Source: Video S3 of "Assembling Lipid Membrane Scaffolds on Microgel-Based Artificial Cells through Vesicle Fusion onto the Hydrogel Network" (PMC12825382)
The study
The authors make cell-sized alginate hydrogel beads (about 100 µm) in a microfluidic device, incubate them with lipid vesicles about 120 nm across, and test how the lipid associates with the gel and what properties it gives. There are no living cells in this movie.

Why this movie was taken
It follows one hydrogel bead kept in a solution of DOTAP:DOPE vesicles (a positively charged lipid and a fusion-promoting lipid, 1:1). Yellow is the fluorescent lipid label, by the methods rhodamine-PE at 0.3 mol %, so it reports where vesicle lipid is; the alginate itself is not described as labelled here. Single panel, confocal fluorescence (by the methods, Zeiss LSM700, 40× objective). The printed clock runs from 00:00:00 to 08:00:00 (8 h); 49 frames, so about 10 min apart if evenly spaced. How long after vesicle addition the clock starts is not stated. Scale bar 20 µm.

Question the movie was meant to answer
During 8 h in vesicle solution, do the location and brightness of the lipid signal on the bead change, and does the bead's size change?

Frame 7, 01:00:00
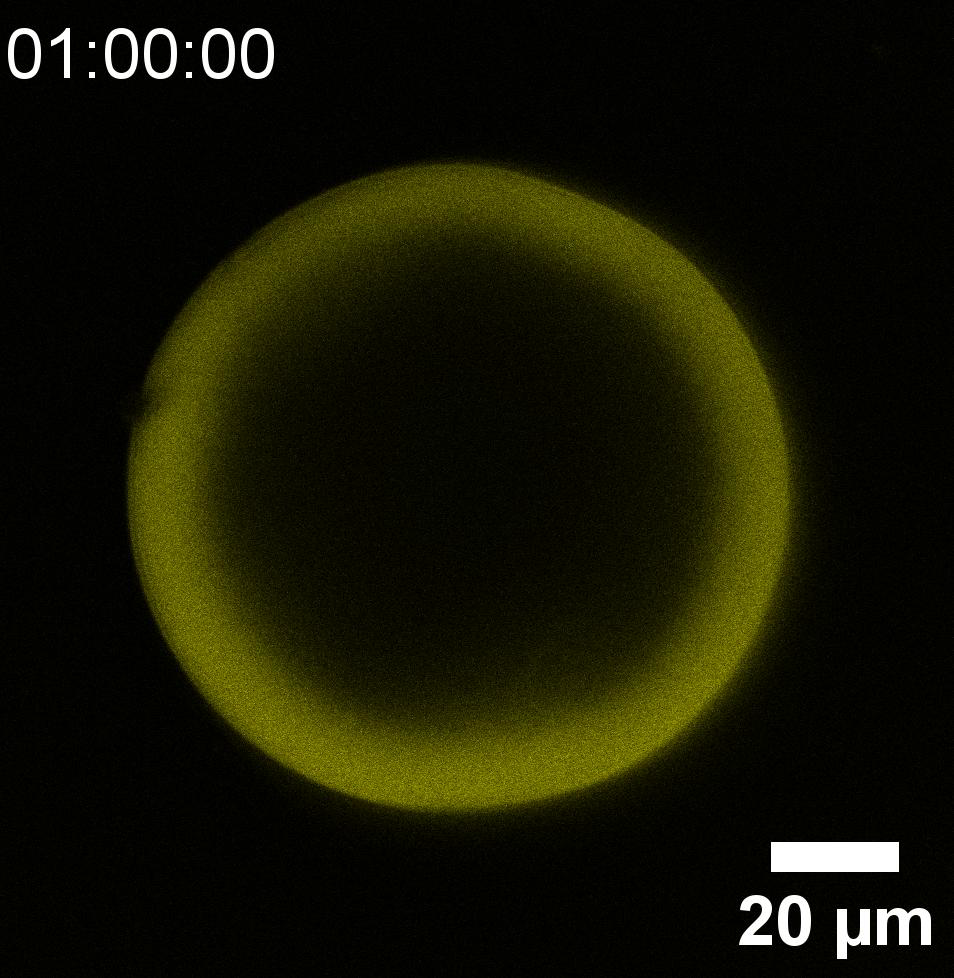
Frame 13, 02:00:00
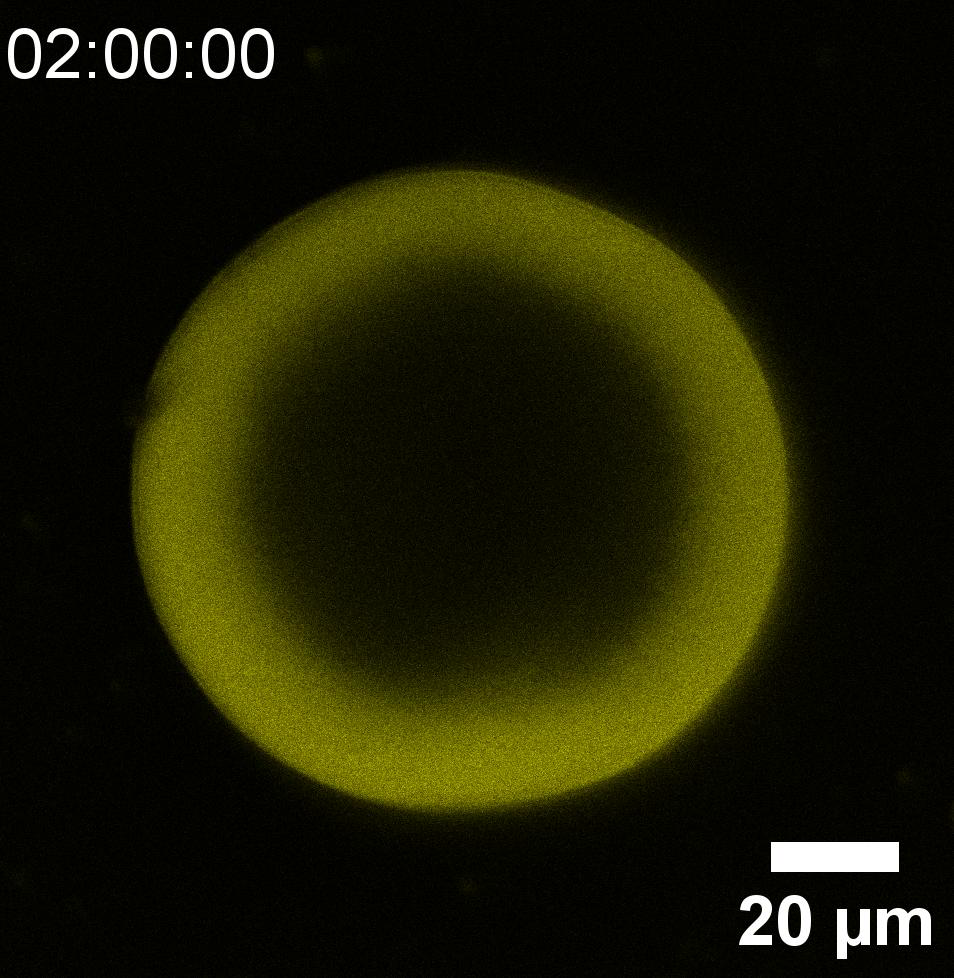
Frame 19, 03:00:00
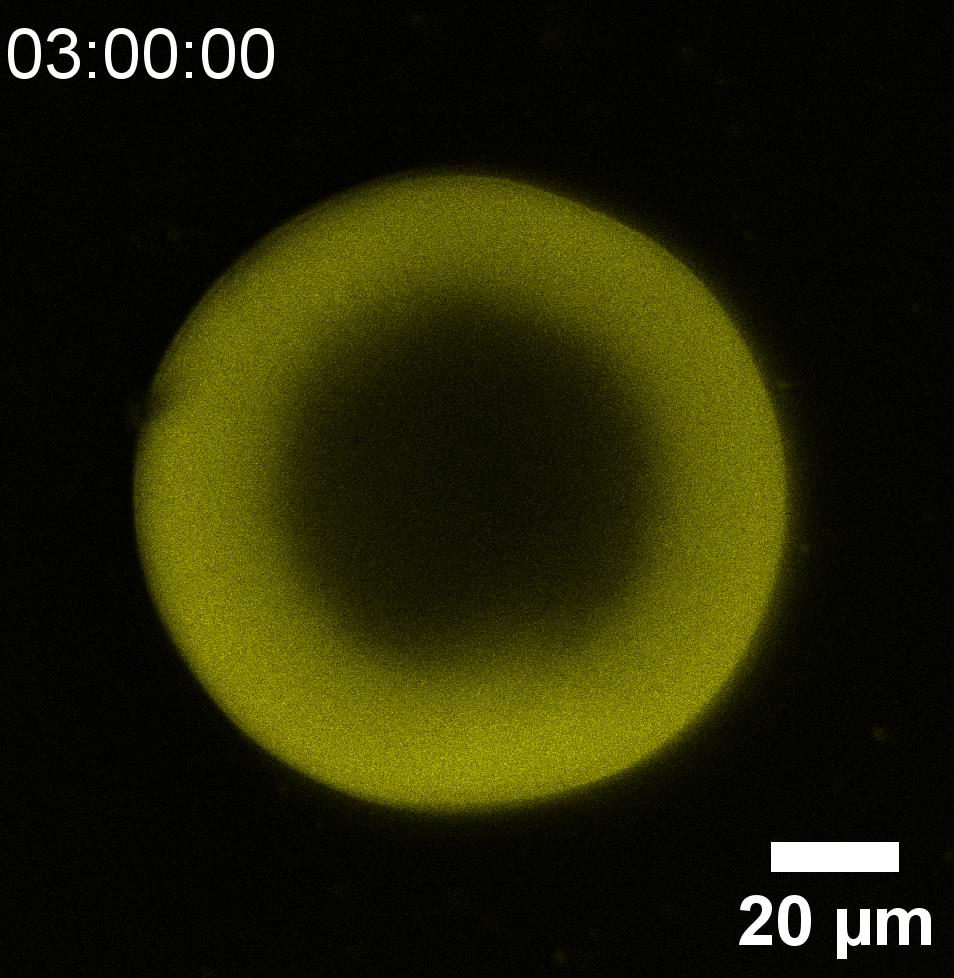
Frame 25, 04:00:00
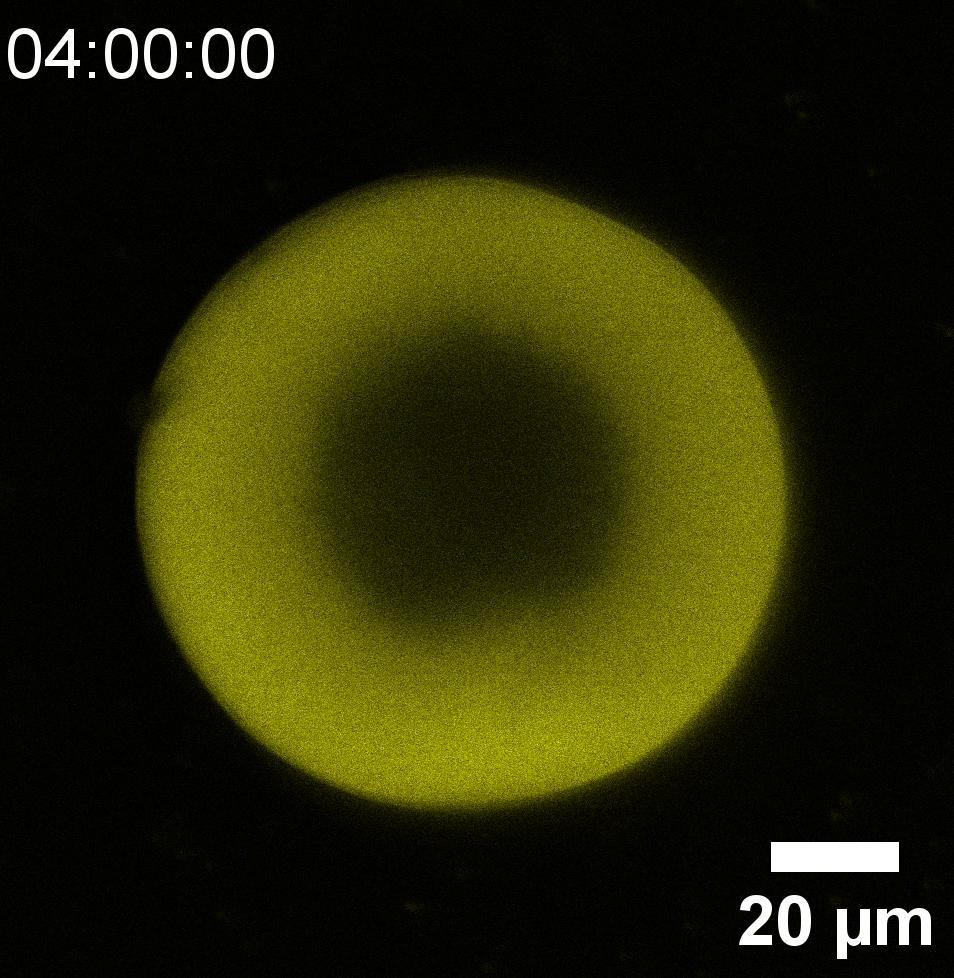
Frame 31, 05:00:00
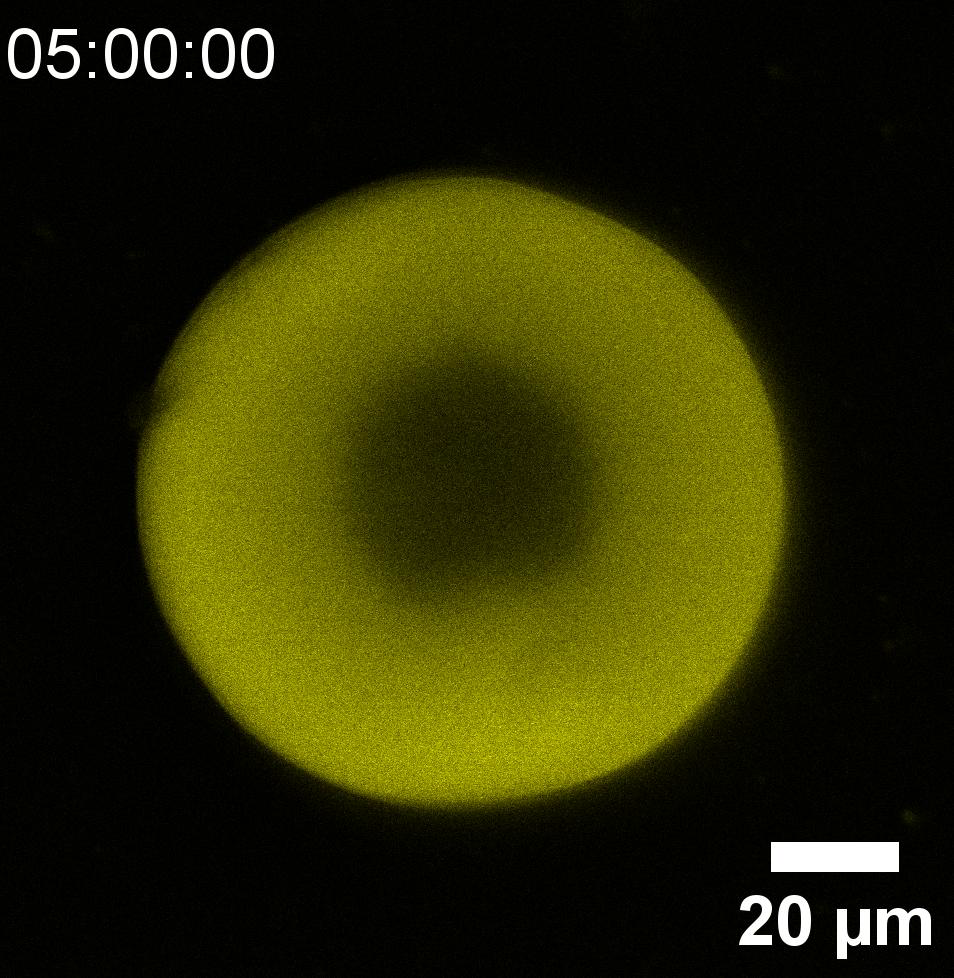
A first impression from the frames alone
The bead keeps gaining signal for hours after the solution looks nearly empty. Seen: the solution is almost dark by 1 h, yet the loaded layer deepens from about 12 µm to nearly the whole radius while the outer gel also brightens. The layer already present does not dim to pay for the new inner signal, so redistribution within this plane cannot explain it. Inference: lipid arrives from a hidden source, such as a dilute but steadily captured vesicle flux, settled vesicles, aggregates or transfer from other beads. Alternatively, rhodamine becomes brighter per lipid as its surroundings change; at 0.3 mol % self-quenching should be weak, so dequenching alone is unlikely. Shrinkage of a few percent is too small.

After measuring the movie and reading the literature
Gel beads keep loading from nearly empty solution
In five of five gel beads about half of the lipid signal arrives after the surrounding solution has lost most of its visible lipid, and the paper's own wash experiment shows this lipid comes from outside; whether supply or the gel sets the later pace is not settled.

Limits first. The movie contains no wash, bath-volume or bead-number test, and after 1 h the data do not single out vesicle supply as the limit: a model with rate proportional to the bath is best in 0 of 5 beads over that period, against saturation in 3 and supply combined with a gel effect in 2.

What is seen is firm. By 1 h the bath around the S3 bead has dropped from 11.9 to 2.7 pixel units, yet the bead loads for seven more hours; the layer deepens, the core rises from 6 to 84 and the outer gel brightens too. In 5 of 5 beads, one in S3 and four in S2, 47-54% of the final volume-weighted signal arrives after 1 h. The two movies share a bath history (r=0.99), so this is probably one chamber and effectively one bath.

The first reader missed a rebound. The bath recovers from 2.7 to 3.8 by about 2.5 h before fading to 1.1, and in 5 of 5 beads loading slows and then speeds up near 1 h. A gel simply filling up would not speed up again. But the S2 beads then slow slightly while their bath still rises, and detrended correlation after 1 h is significant in 0 of 5. I read this as supply shaping the first hours, with gel-side slowing likely to matter later.

That the lipid comes from outside is the authors' result. In Fig S10 washed beads neither deepen nor brighten over 90 min, while beads kept with vesicles gain 19% coverage (n=10 each). Dye brightening and internal redistribution are therefore unlikely as main causes. A simple diffusion estimate, with assumed viscosity, says the faint remaining bath can carry the flux. A dim halo around beads agrees in size but could be shading, and one of two checks failed; I give it no weight.

A hidden stock is inferred only. In S3 the bead gains 19.7 for a bath loss of 9.2 before 1 h and 55.5 for a loss of 1.6 afterwards. A closed, mixed bath cannot do both: either the plane is resupplied, or the early loss went mostly elsewhere. Which source or sink is unknown.

The paper plots the rising bead signal (Fig 3D) and shows that external vesicles are required; in what I read it does not describe the bath emptying or rebounding. The nearest known work, reviewed in PMC7558656, describes shell-wise loading of charged microgels controlled by outside liquid, shell, or both. What remains new is the bath history and its match to loading in this system: a new case of a known kind.

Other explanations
(a) Dye brightening per lipid without delivery, main cause: about 4%. Against: Fig S10, 0.3 mol% label. A small contribution is not excluded.
(b) Redistribution inside the bead, main cause: about 3%. Against: shell and core both rise in 5 of 5; no inward spread in Fig S10. May contribute in the last hour, when total gain is only 1.6-2.1% and the core still rises.
(c) Gain, focus or display drift: about 3%. Against: bath falls while beads rise. Low-end clipping leaves the background offset uncertain by about 1 unit.
(d) Shrinkage: too small; content is corrected for it.
(e) Gel-side slowing (filling or a thicker shell) sets the pace after 1 h: about 60%, alone or with supply. For: a check model fits, weak detrended correlation, S2 beads slowing slightly while the bath rose. Against: it cannot by itself give the dip and recovery near 1 h in 5 of 5.
(f) Settled vesicles, aggregates, walls or other beads as the late source: cannot tell. Specks appear from about 2 h (up to 7-8 a frame), too few to weigh.
Halo evidence is neutral: fitted amplitude agrees with Fick within about 2-fold in frames 1, 13 and 19, but is noisy elsewhere, its fraction is fairly constant as shading would give, it is absent at the non-penetrating S5 bead (hoped for) and also at the partly loaded DOTAP:DOPE S6 bead (not expected).

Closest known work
Nearest: PMC7558656 (review, opened). Surfactants and amphiphilic drugs load charged microgels as a growing shell; diffusion through the stagnant liquid outside controls most of the process in several systems, with shell transport sharing control in others. Same: core-shell loading with shrinkage under outside and shell control. Differs: small amphiphiles at fixed bath concentration. Left as new: only the bath history (loss, rebound) and its match to loading in this vesicle-alginate system.
PMC12825382 (source, opened): external vesicles required; bath not analysed in what I read.
PMC8774790 (opened): microgels stopped at intermediate loading by depleting a limited drug volume.
PMC6318605 (opened): lysozyme in PSS microgels, dense-shell transport limits; this resembles the later phase here.
PMC10938137 and PMC6318628: search listings only.

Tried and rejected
My first draft said supply sets the pace throughout and that the shell is not the main resistance; model comparison withdrew both after 1 h (pure supply best in 0 of 5). Spearman 0.97 on smoothed rates rejected as proof because of shared trends; differences after 1 h significant in 0 of 5. The log-log slope depends on offset: 0.95-1.08 at 0.5, 0.66-0.77 at 1.0. Halo kept only as neutral. First S2 background and speck counts were contaminated by other beads, redone. The models use 16 blocks per bead with smooth, correlated predictors, so AICc gaps are a guide, not proof. Lipid concentration not derived. si_002, si_008 and si_009 not opened: bead production, rehydration, dye permeation.

